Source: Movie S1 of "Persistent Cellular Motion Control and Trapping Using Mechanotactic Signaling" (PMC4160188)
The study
The authors place vegetative wild-type Dictyostelium discoideum cells (strain AX2) on the hydrophobic plastic floor of a microfluidic channel, push buffer over them with a syringe pump, and track how the cells move when the strength or direction of the flow, or the calcium level, is changed.

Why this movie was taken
It tests a pre-planned flow programme on three cells. Shear stress is 0.18 Pa along the x axis, with steady periods and a period of rapid direction reversals; external calcium is 3 mM. Bottom: phase contrast image, no fluorescent marker; the red arrow above it gives the flow direction. Top, against time: left, the cell position the authors aimed for (green circle = current time); middle, the imposed shear stress, its sign giving direction (red circle); right, measured x position of each cell, starting positions shifted arbitrarily (blue circles). The printed clock runs from 0 to 2593.5 s, about 6.5 s per frame. Scale bar 50 µm.

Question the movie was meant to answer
How, if at all, do the cells' positions and movements relate to the imposed flow over time?

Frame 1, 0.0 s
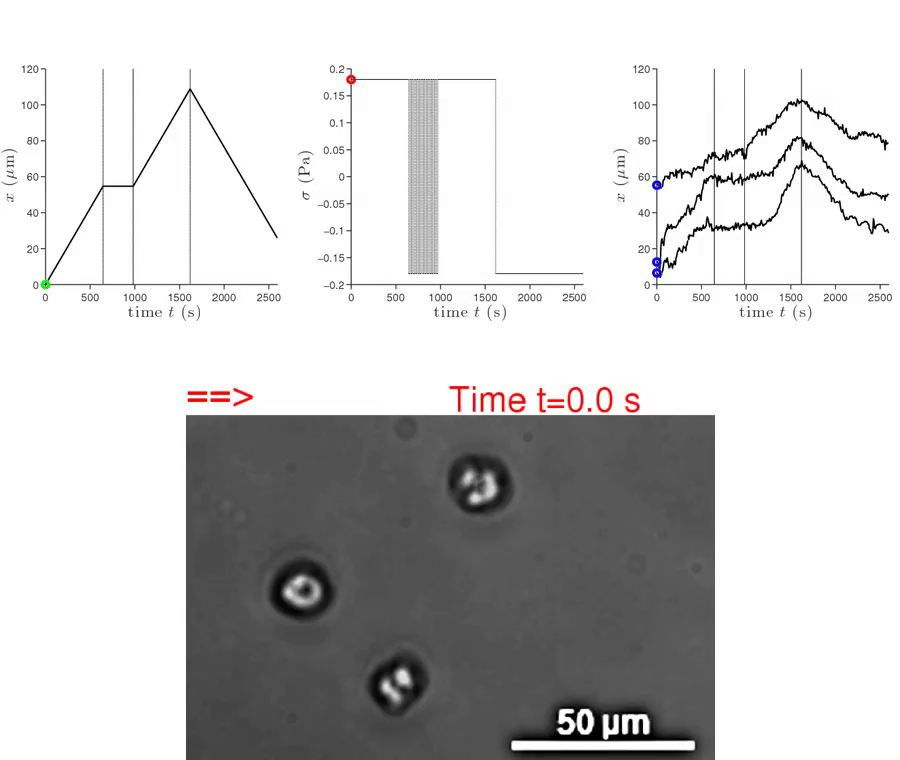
Three vegetative *Dictyostelium* amoebae sit apart on the channel floor, so each can respond without touching a neighbour. Such a cell normally crawls by polymerising actin into pseudopods at its front, gripping the substrate through adhesion proteins, and retracting its rear with the help of myosin II. Without a cue, it changes direction often. Earlier work shows that shear can bias this crawling along the flow, with external calcium, here 3 mM, contributing to the response.

The experiment asks whether flow direction can steer the cells on a planned course: steady forward flow, rapid reversals with no lasting direction, forward flow again, then one sustained reversal. The complete position traces are already drawn, but on their own they cannot separate active crawling from passive dragging. Cell shape and the timing of each turn will help.

At time zero the flow is set to 0.18 Pa in the forward direction. The cells are compact and nearly round, about 15 µm across, with thick dark phase-contrast edges and no clear pseudopod or tail. They are therefore probably weakly spread and not yet polarised, perhaps because they have only recently settled or felt the flow. One still frame cannot show whether they are moving.

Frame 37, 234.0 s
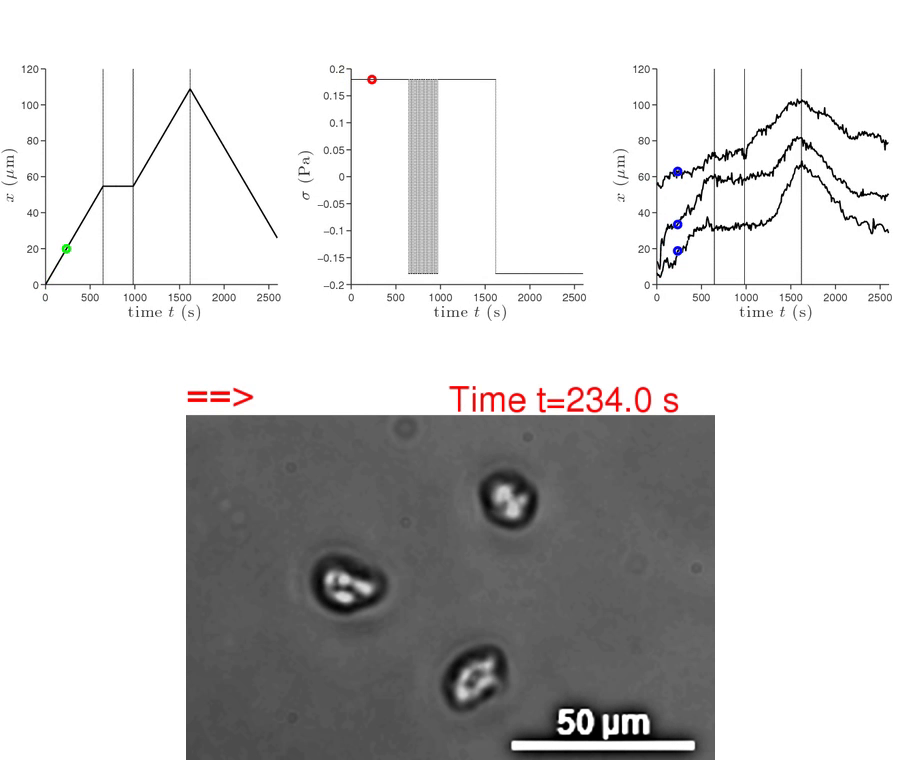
All three amoebae have left their rounded state and are now travelling downstream in bursts, each on its own schedule, and one burst looks passive. The lower cell first reaches across the flow toward its left neighbour, which extends toward it at about the same time; they come within about 6 µm by 32.5 s without visibly touching. Between 39 and 45.5 s the lower cell's free end swings about 24 µm downstream while its other end stays put, so the flow probably swung a poorly attached front round an anchored rear. It lies along the flow by 78 s, puts out two protrusions, and has gained about 21 µm by 117 s, then nearly stalls as it rounds up. The left cell elongates obliquely, swings toward the flow axis, rounds up and now tapers downstream, about 12 µm along. The upper cell stays mostly compact and gains only about 8 µm.

Shear was constant, so the separate later bursts and shape changes still favour active crawling: probably actin-driven extension, then myosin II-assisted retraction. By rough estimate, drag on such a cell is a few tenths of a nanonewton at most, below the nanonewton tractions measured elsewhere, but the swing suggests flow can move a cell when its grip is weak. Flow seems to bias direction without setting the pace; only the reversal can test that steering.

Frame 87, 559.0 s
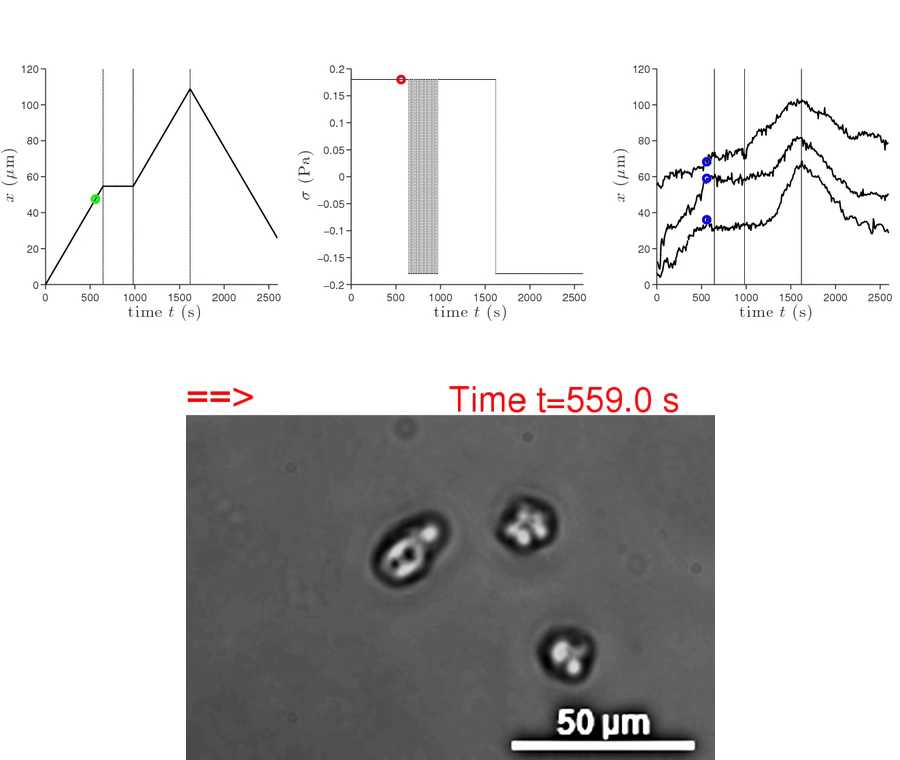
All three amoebae keep drifting downstream under unchanged forward flow, but their sideways steps show they are still crawling. While the left cell advances about 17 µm, it also moves about 10 µm across the flow; the upper cell moves about 7 µm the opposite way and only 5 µm downstream. Drag from one uniform flow would not push neighbours to opposite sides.

The lower cell gains most, about 26 µm, close to the planned pace. By 344 s it has thrown a long protrusion downstream, then shortens by 396 s with almost no net gain before advancing again. The left cell extends obliquely downstream to one side at 396 s, rounds up, then elongates obliquely to the other side at 559 s. The upper cell keeps changing shape too, so its slow progress probably reflects poorly aligned protrusions or less productive adhesion rather than inactivity. Shear probably biases which actin-driven protrusions persist, without dictating each one.

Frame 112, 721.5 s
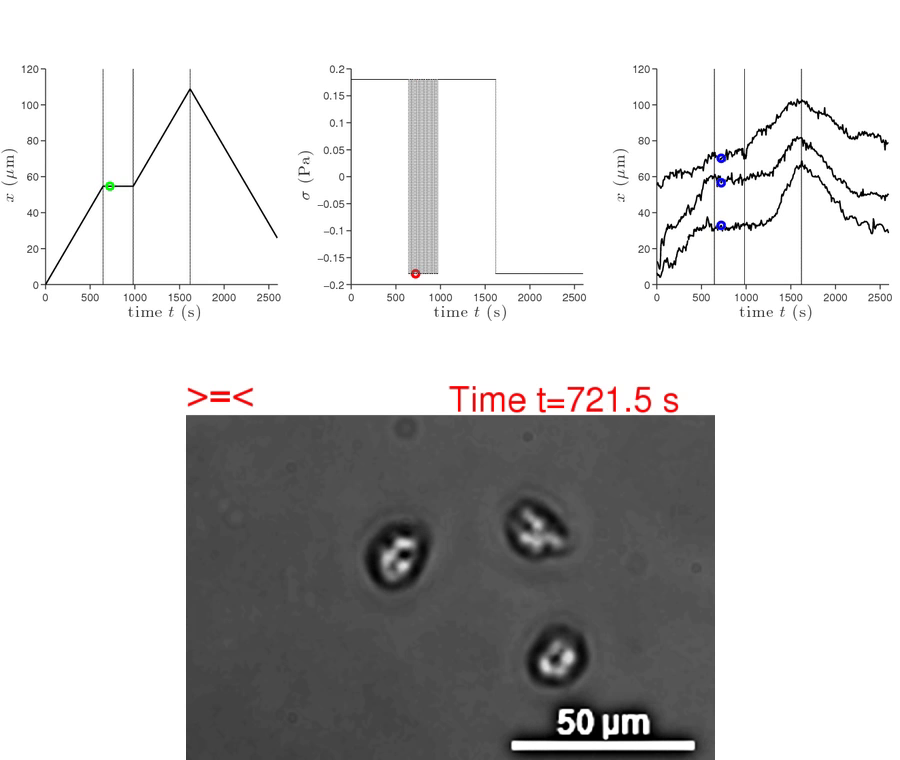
The amoebae lose net progress but keep their motility. Since the rapid reversals began at 650 s, each direction lasting about 26 s, the left and upper cells have shifted less than 2 µm along the flow axis and the lower cell has drifted back 4 to 5 µm, yet all keep remodelling: the upper cell changes from rounded to triangular to an oblique taper, and the left cell broadens, then narrows again. Flow with no lasting direction probably reverses before a favoured front can become established, so protrusions form without adding up to travel. Alternating drag would also average out, so the standstill alone does not prove steering.

The reversals also did not cause all of the stall. While flow was still forward, the lower cell had already stopped gaining ground, and the left cell withdrew its oblique protrusion, stretched across the flow by 637 s and lost about 6 µm upstream, partly because its outline shortened. The upper cell extended downstream at 585 s, then contracted sharply by 611 s before spreading again. Moving upstream against steady flow fits internally driven protrusion and retraction better than dragging, with shear acting only as a bias.

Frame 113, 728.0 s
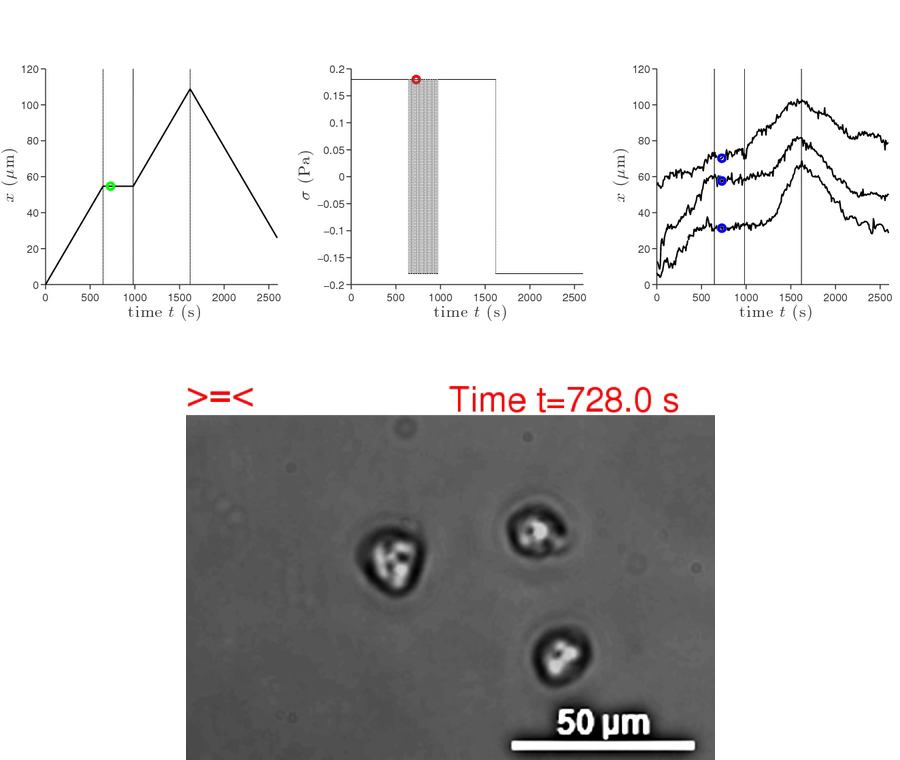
The amoebae keep changing shape without travelling, and they do so independently even as the flow switches from reverse to forward. In 6.5 s the left cell goes from oval to roughly triangular, spreading a blunt corner toward the reverse-flow side, and its centre shifts about 2 µm that way. The upper cell draws in most of its oblique taper and rounds up, leaving only a faint nub, with almost no net displacement. The lower cell stays compact and edges about 1 µm forward.

These shifts are small and partly reflect changed outlines, but the cells do not move together as shared drag would predict. The left cell is probably extending an actin-rich protrusion while cortical contraction, likely involving myosin II, shortens the upper one. Its corner could have been favoured by the preceding reverse flow or could be spontaneous; one reversal cannot distinguish them. Pseudopods elsewhere often last tens of seconds, so fast-alternating shear may leave little time for either direction to bias them.

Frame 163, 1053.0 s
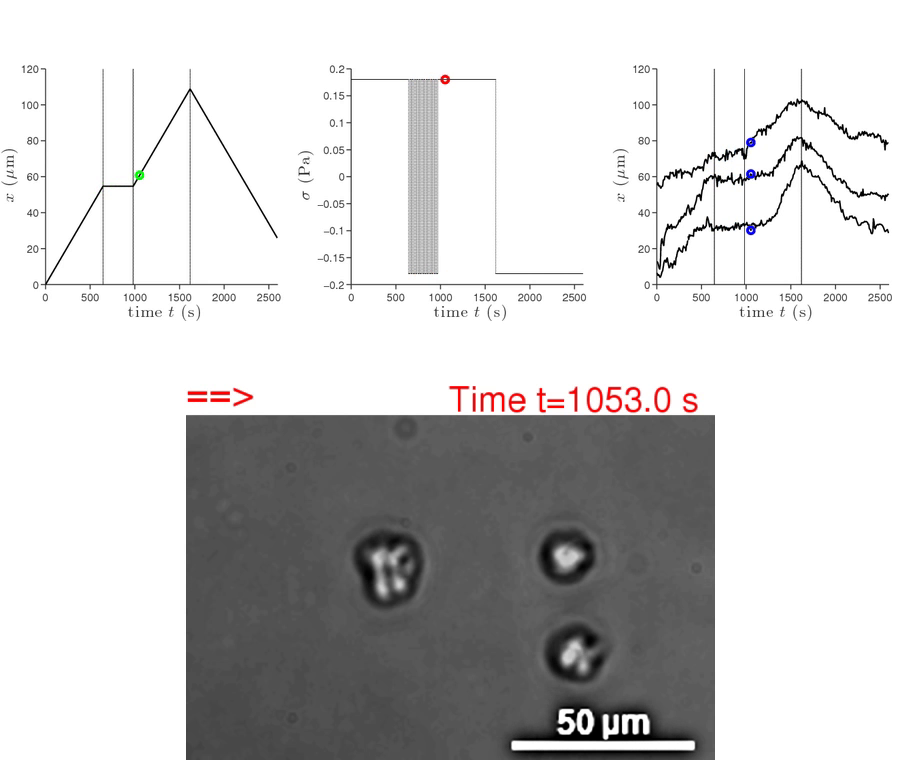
The rapid reversals withhold lasting guidance without halting motility. While they continue, the upper amoeba extends downstream by 780 s and withdraws by 838.5 s, then shifts about 5 to 6 µm across the flow and creeps about 4 µm forward, while its neighbours show no matching sideways travel. Drag along the flow axis cannot easily explain that, so its crawling machinery is probably still making productive protrusions and grips.

Steady forward flow resumes at 975 s, and the cells restart unequally. The upper cell, slowest earlier, lies obliquely with a narrow upstream end at 1001 s, then rounds up by 1053 s with its body about 4 µm farther downstream, consistent with rear retraction; the printed trace roughly doubles this step. The lower cell gains about 3 µm, with a small downstream irregularity that may be a protrusion. The left cell stretches across the flow and slips about 3 µm upstream.

Each cell's existing polarity or adhesion may therefore set its delay. Brief slipping remains possible for the upper cell, but steady shear does not carry all three along together.

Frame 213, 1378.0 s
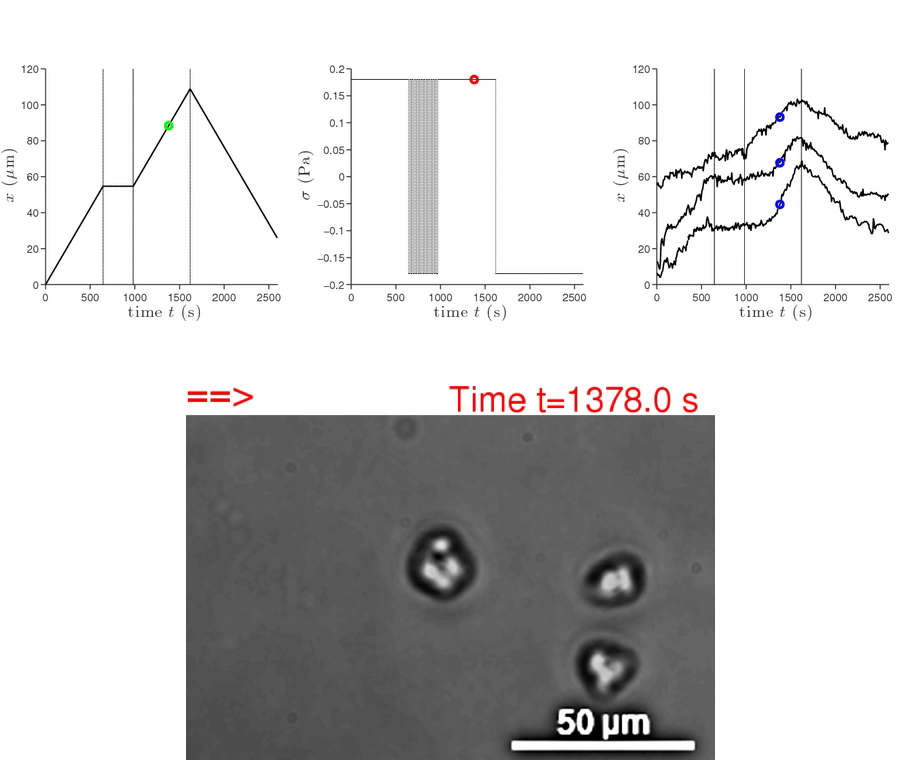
All three amoebae now regain downstream travel, but steady shear restores it at different times. The upper cell starts first and keeps going. Its tapered protrusions swing from one side to the other, then point nearly downstream at 1215.5 and 1267.5 s. It ends with a broad downstream side and a narrow upstream end, about 14 µm ahead and 6 to 7 µm across the flow.

The lower cell loses its downstream irregularity and tapers upstream by 1105 s, slipping back about 3 µm before recovering; it gains about 9 µm overall, nearly all after 1267.5 s. The left cell advances slowly, repeatedly stretching and rounding, then covers nearly half of its 14 to 15 µm gain between 1326 and 1378 s.

Constant drag alone would not produce these unequal delays. Shear probably favours downstream actin-driven protrusions, but travel likely also requires a persistent front, productive grip and rear release. Looser adhesion could contribute to the left cell's late burst.

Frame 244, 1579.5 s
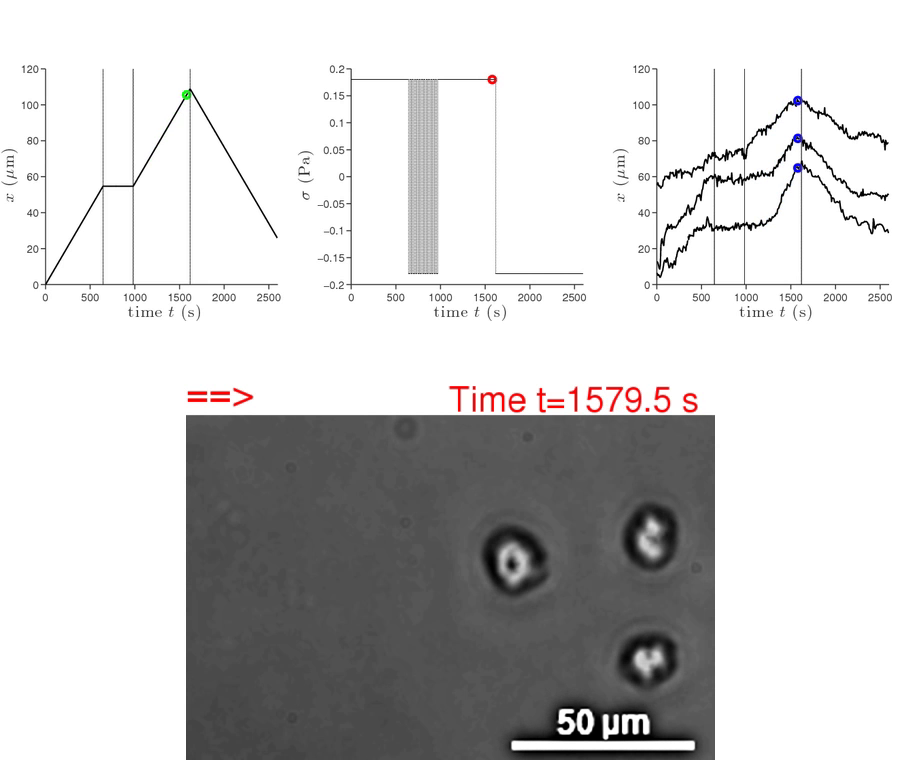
Guidance by the steady flow is now strongest, as all three amoebae advance at once without crawling in step. The left cell, slowest to restart, covers about 20 µm, slightly more than the planned 17 µm. Its progress spans the whole interval, so the late burst noted earlier began a sustained run and brief slipping is a less likely cause.

The lower cell shows its protrusion cycle most clearly and gains about 11 µm. It stretches across the flow at 1410.5 s, then advances about 7 µm while sending a long protrusion obliquely downstream by 1482 s. It draws most of this in by 1495 s and extends the same way again by 1514.5 s, gaining only about 1 µm. By 1547 s its upstream end tapers, and it has moved forward about 2 µm more before rounding up. Repeated extension on one side fits a front whose direction persists, with actin pushing it out and the rear, probably helped by myosin II, letting go later.

The upper cell gains most of its 9 to 10 µm before 1482 s, while moving about 12 µm sideways, away from its lower neighbour. That path again argues against passive drag. The cells approach the reversal fairly rounded, so their fronts may be easy to reposition.

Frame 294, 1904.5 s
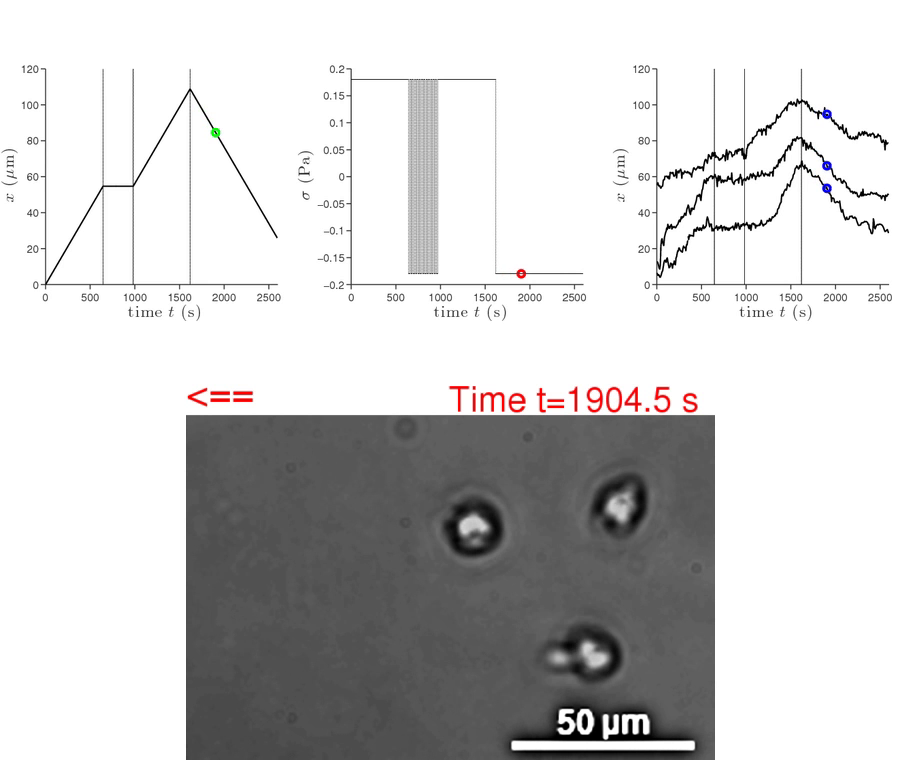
All three amoebae reverse their net travel when the sustained flow turns just after 1618 s, strong evidence that shear direction steers them. Each has moved about 3 to 6 µm the new way by 1690 s, with no long stall like that after the rapid reversals. Their fronts were probably still easy to replace.

The lower cell shows this best. At 1631.5 s it still holds a protrusion across the flow, leaning toward the old downstream side; by 1690 s this is gone and it tapers the new way. It gains about 15 µm and ends with a long, blunt downstream protrusion whose tip springs about 7 µm outward within 6.5 s. Such abrupt, rounded growth suggests a pressure-driven bleb: in other Dictyostelium work blebs expand abruptly, while pseudopods grow more slowly (PMC7007555). Phase contrast cannot exclude an actin-filled pseudopod. The left cell points downstream by 1852.5 s, then rounds up, about 12 µm along.

The upper cell gains only about 8 µm, slowing late as it stretches across the flow. It and the left cell also shift about 9 µm sideways, unlike the lower cell, so shared drag alone cannot explain the turn. All lag the planned 24 µm, again suggesting flow sets direction better than pace.

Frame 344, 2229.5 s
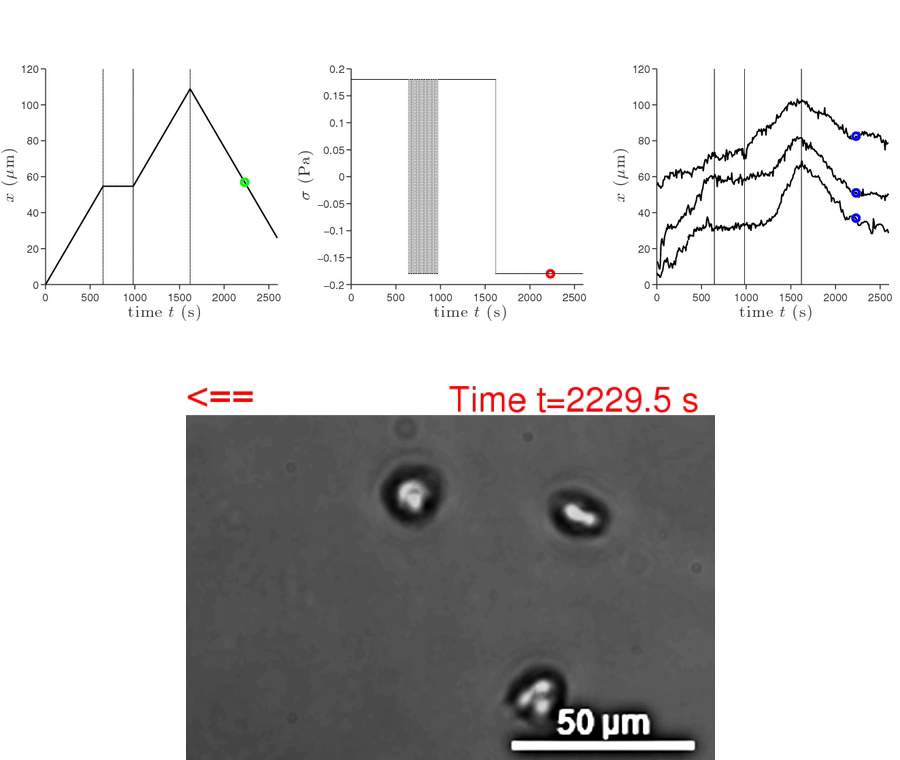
All three amoebae keep travelling downstream after the reversal, covering about 12 to 17 µm, but they do so in steps and lose pace against the planned 27 µm. The lower cell withdraws its long protrusion within 13 s, by 1917.5 s. Its body sits only about 3 µm farther downstream than before the extension and then pauses until 1956.5 s, so the protrusion itself anchored little advance. The cell then moves about 6 µm by 2015 s, with new protrusions on its downstream side.

The left cell covers about 14 µm by 2067 s, when it extends a blunt downstream protrusion, elongates along the flow by 2119 s, then rounds up by 2177.5 s. It gains almost nothing downstream after 2119 s, yet crosses about 5 µm sideways. Its motor is therefore running while flow bias no longer dominates. The upper and lower cells step about 5 µm between 2119 and 2177.5 s, then nearly stall too.

Over the interval, the left and lower cells drift about 10 and 11 µm to opposite sides, which uniform drag cannot explain. Shear was unchanged, so the slowing probably reflects failed protrusions or fading sensitivity, which these frames cannot separate.

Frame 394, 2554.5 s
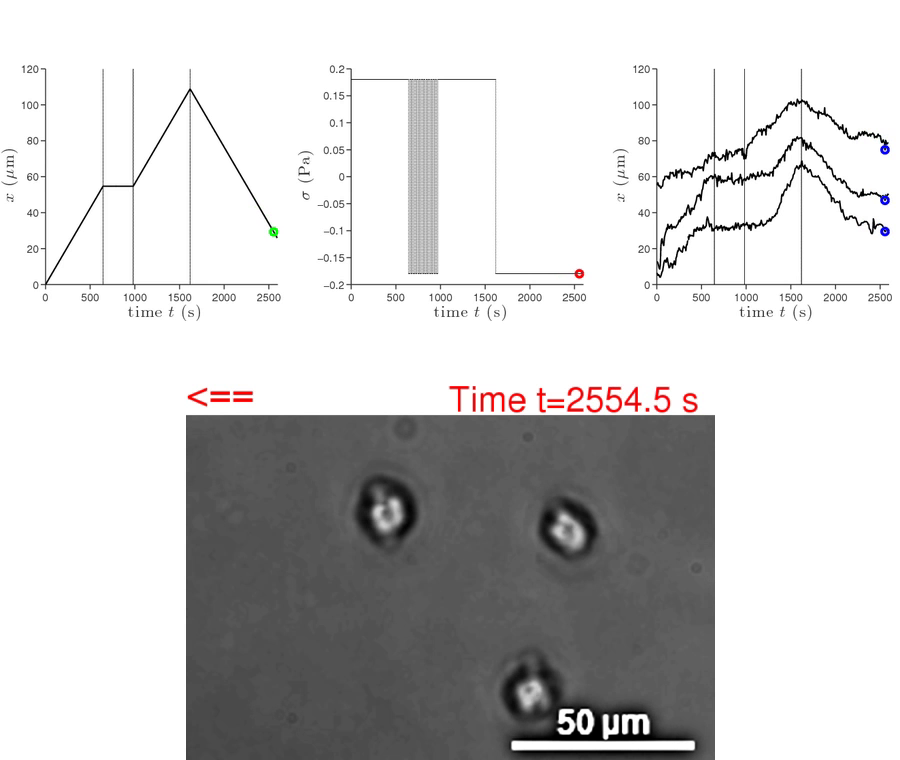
All three amoebae stay motile under unchanged flow but turn little of that effort into downstream travel, about 7 µm for the left cell and only 2 to 3 µm for the others, against a planned 28 µm. The left cell advances to 2281.5 s, slips back about 2 µm, then flattens by 2392 s. Its weaker phase contrast beside crisp neighbours suggests a thinner body, probably with more substrate contact. It drifts back slightly as it tapers obliquely by 2502.5 s, before stepping downstream again.

The lower cell reaches downstream at 2281.5 s, rounds up with little gain, and later tapers across the flow. Such protrusions probably fail to establish a lasting front. The upper cell barely advances until 2502.5 s, then moves downstream too. These late steps make complete loss of flow sensitivity less likely, though it may have weakened.

Since the reversal, the cells have covered less than half the planned return: shear sets their net direction, while each cell's own protrusion and adhesion cycle probably limits pace.

